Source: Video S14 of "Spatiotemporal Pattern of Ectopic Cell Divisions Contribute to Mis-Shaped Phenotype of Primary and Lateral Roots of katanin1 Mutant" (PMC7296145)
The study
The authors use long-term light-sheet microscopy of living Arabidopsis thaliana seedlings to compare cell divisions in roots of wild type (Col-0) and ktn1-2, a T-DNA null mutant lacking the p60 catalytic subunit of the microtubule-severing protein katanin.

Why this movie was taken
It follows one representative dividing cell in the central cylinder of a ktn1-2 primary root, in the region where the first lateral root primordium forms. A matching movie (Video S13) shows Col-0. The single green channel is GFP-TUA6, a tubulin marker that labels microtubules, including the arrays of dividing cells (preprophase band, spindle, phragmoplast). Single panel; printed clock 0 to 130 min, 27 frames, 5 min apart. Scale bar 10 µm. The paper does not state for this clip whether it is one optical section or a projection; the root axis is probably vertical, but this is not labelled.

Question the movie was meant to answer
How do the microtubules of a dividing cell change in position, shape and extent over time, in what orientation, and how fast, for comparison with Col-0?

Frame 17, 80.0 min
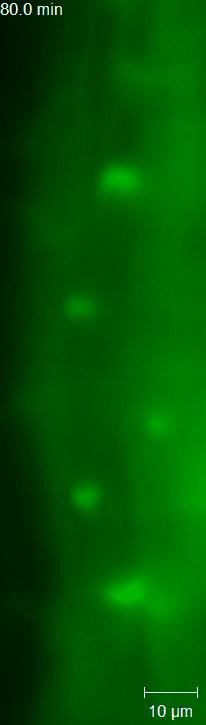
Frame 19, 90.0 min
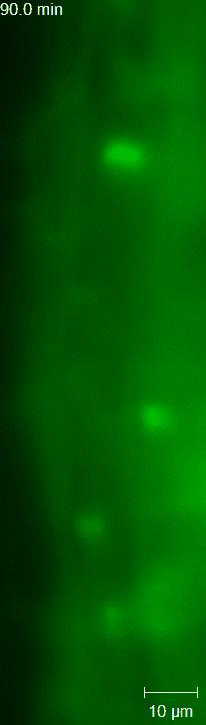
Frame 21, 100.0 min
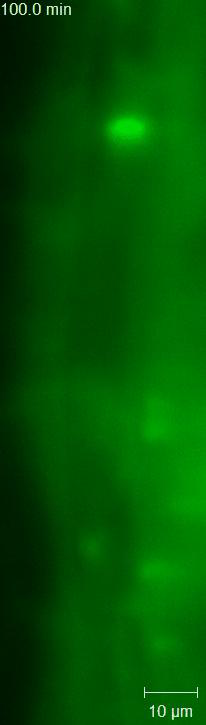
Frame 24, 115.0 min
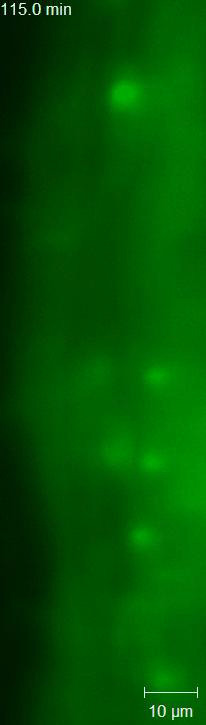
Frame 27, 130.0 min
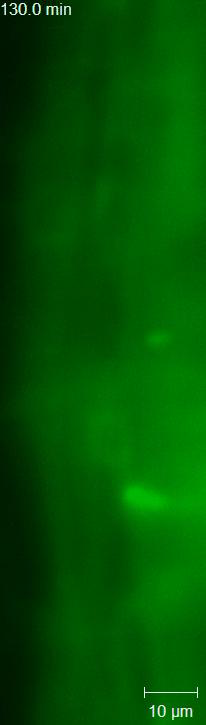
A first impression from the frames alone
One phragmoplast advances obliquely, while the others run nearly along the root axis. The frames show the near edge moving sideways toward the main cell as it climbs. From 95 to 125 min it covers roughly 13 µm along the axis and about 4 µm across. The far edge drifts slightly the other way until 115 min, so the two edges lie on one slanted line. By eye from the contact sheets, the tilt is about 10° overall and nearer 18° for the near edge. The younger cell's plate tilts only about 3°. The upper array in the same region stays nearly axial, and both lie in the same images, so shared drift does not explain the difference. The notes call all these divisions longitudinal. Oblique or poorly corrected division planes are a plausible result of losing katanin, but a tapered or slanted cell would guide a phragmoplast in the same way. Only one plate does this clearly, so the link to katanin is inference.

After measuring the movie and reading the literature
One slanted cell plate, cause not settled
In one root lacking katanin, one new cell wall grew at a slant of about 8 degrees and its tip passed beside the end of a neighbouring division; the shape of the cells may explain this, but neither that nor a katanin steering defect could be shown.

The deciding test, the plate's tilt against its own cell walls in depth, cannot be run on this clip, and the nearest substitute went against my first reading. The cause is therefore left open.

When a long root cell divides lengthwise, two phragmoplast edges travel apart along it, laying the new wall between them. The first reader picked out one plate at lower right as slanted. It is: 1 of the 4 plates with both edges tracked, tilted 8-9° edge to edge. Its near edge rises 13.6 µm and shifts 3.0 µm sideways, 13.2 ± 0.6°, less than the 18° first given. Drift is negligible in those frames. The other three plates lie within about 4° of vertical.

Single edges are less tidy. Of five other edges tracked in the lower half, three tilt the same way by 5-7°, one is this plate's own far edge at 2.4°, and the closest, in the same column above, tilts 2.6° the other way. The outer left ridge slants about 9°, but half that at the plate's height. Texture at the plate's own site, taken from frames without a phragmoplast there, leans only 1.5 ± 1.6°. Texture is a poor guide, however: over 12 edge segments it does not predict edge tilt, and one other segment misses by as much.

One event favours cell shape. In the last frame the slanted edge lies beside, and slightly past, the lower edge of the upper right plate, about 4 µm to its left. A straight course would have met that edge. Two cells with tapered, overlapping ends would look like this; so would two edges at different depths in a projection. The side-by-side position is seen; the tapered ends are inferred.

A katanin effect is neither shown nor excluded. In Col-0 S13, one cell's edges lean 6-7° in a stele that leans similarly. Tracks over 10° from the stele axis number 3 of 46 in ktn1-2 S11 and 1 of 23 in Col-0 S9. Median scatter is larger in S11 (3.3° against 1.7°), but not significantly for long tracks, and there is one root per genotype.

The paper plots this track, unlabelled, in Figure S7C and uses the clip for speed. It reports oblique planes in katanin-mutant epidermis and pericycle, and an earlier paper pictures an oblique ktn1-2 phragmoplast. What is left as new is one measured tilt, its cause unknown. Several roots per genotype, in 3D with a membrane marker, would decide.

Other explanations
1. Projection effect (about 25%): Methods say movies are maximum projections, so the plate may move in depth and the two edges that seem to pass may lie at different depths. For: it needs no slanted wall and fits the near-axial texture. Against: nothing measured; no depth information.
2. Katanin-dependent misplacement or poor correction of the plane (about 20%). For: the near edge is steeper than every local reference I measured; oblique planes are known in these mutants; scatter around the stele axis is larger in S11 than S9 (3.3° against 1.7°). Against: 1 of 4 plates in one root; the Col-0 track set also contains a deviation over 10° (1 of 23 against 3 of 46); the scatter difference is not significant for tracks of 10 or more points.
3. Drift, splice or tracking error (about 5%). Against: drift 0.3 px or less, smooth seven-frame track, confirmed by line profiles in frames 26-27. Crowding on a bright background remains.

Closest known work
Nearest: PMC5443160 (opened, passages): in ktn1-2 cotyledon/petiole epidermis an oblique phragmoplast is pictured, and spindles and phragmoplasts rotate, the phragmoplast then rectifying towards the original plane. Same allele and marker; different tissue, and it has the preprophase band as reference. Left as new here: one measured tilt of a lengthwise stelar plate, cause unknown.
PMC7296145 (source, opened): oblique planes in katanin-mutant epidermis and pericycle; no tilt of longitudinal stelar divisions.
PMC13539979 (opened, passages): Arabidopsis cambium cells divide along their long axis using the cortical division zone and POK kinesins, independently of the preprophase band. Lengthwise divisions too; not katanin.
PMC7866812 (opened; searched words gave no match, abstract only): cell plate defects in fra2.
PMC5972647, PMC13615675 (not opened; abstracts): oblique stele walls in a myosin XI mutant; misoriented preprophase bands in maize katanin mutants.

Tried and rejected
My first reading, that the tissue's slant explains much of the tilt, was cut back: texture at the plate's own site is near axial (1.5 ± 1.6°), and texture proved a poor predictor of edge tilt in general. S11 against S9: p = 0.003 for all tracks and 0.02 against neighbouring tracks, but p = 0.11 for tracks of 10 or more points; tracks from one root per genotype are not independent and the S11 stele is more crowded. Template matching to find S14 in S11 failed (best 0.30, no unique time). The first S13 lower-edge fit was contaminated and replaced. Tracing the wall beside the plate gave jumping boundaries that differ between early and late frames. S12 gave no usable depth.

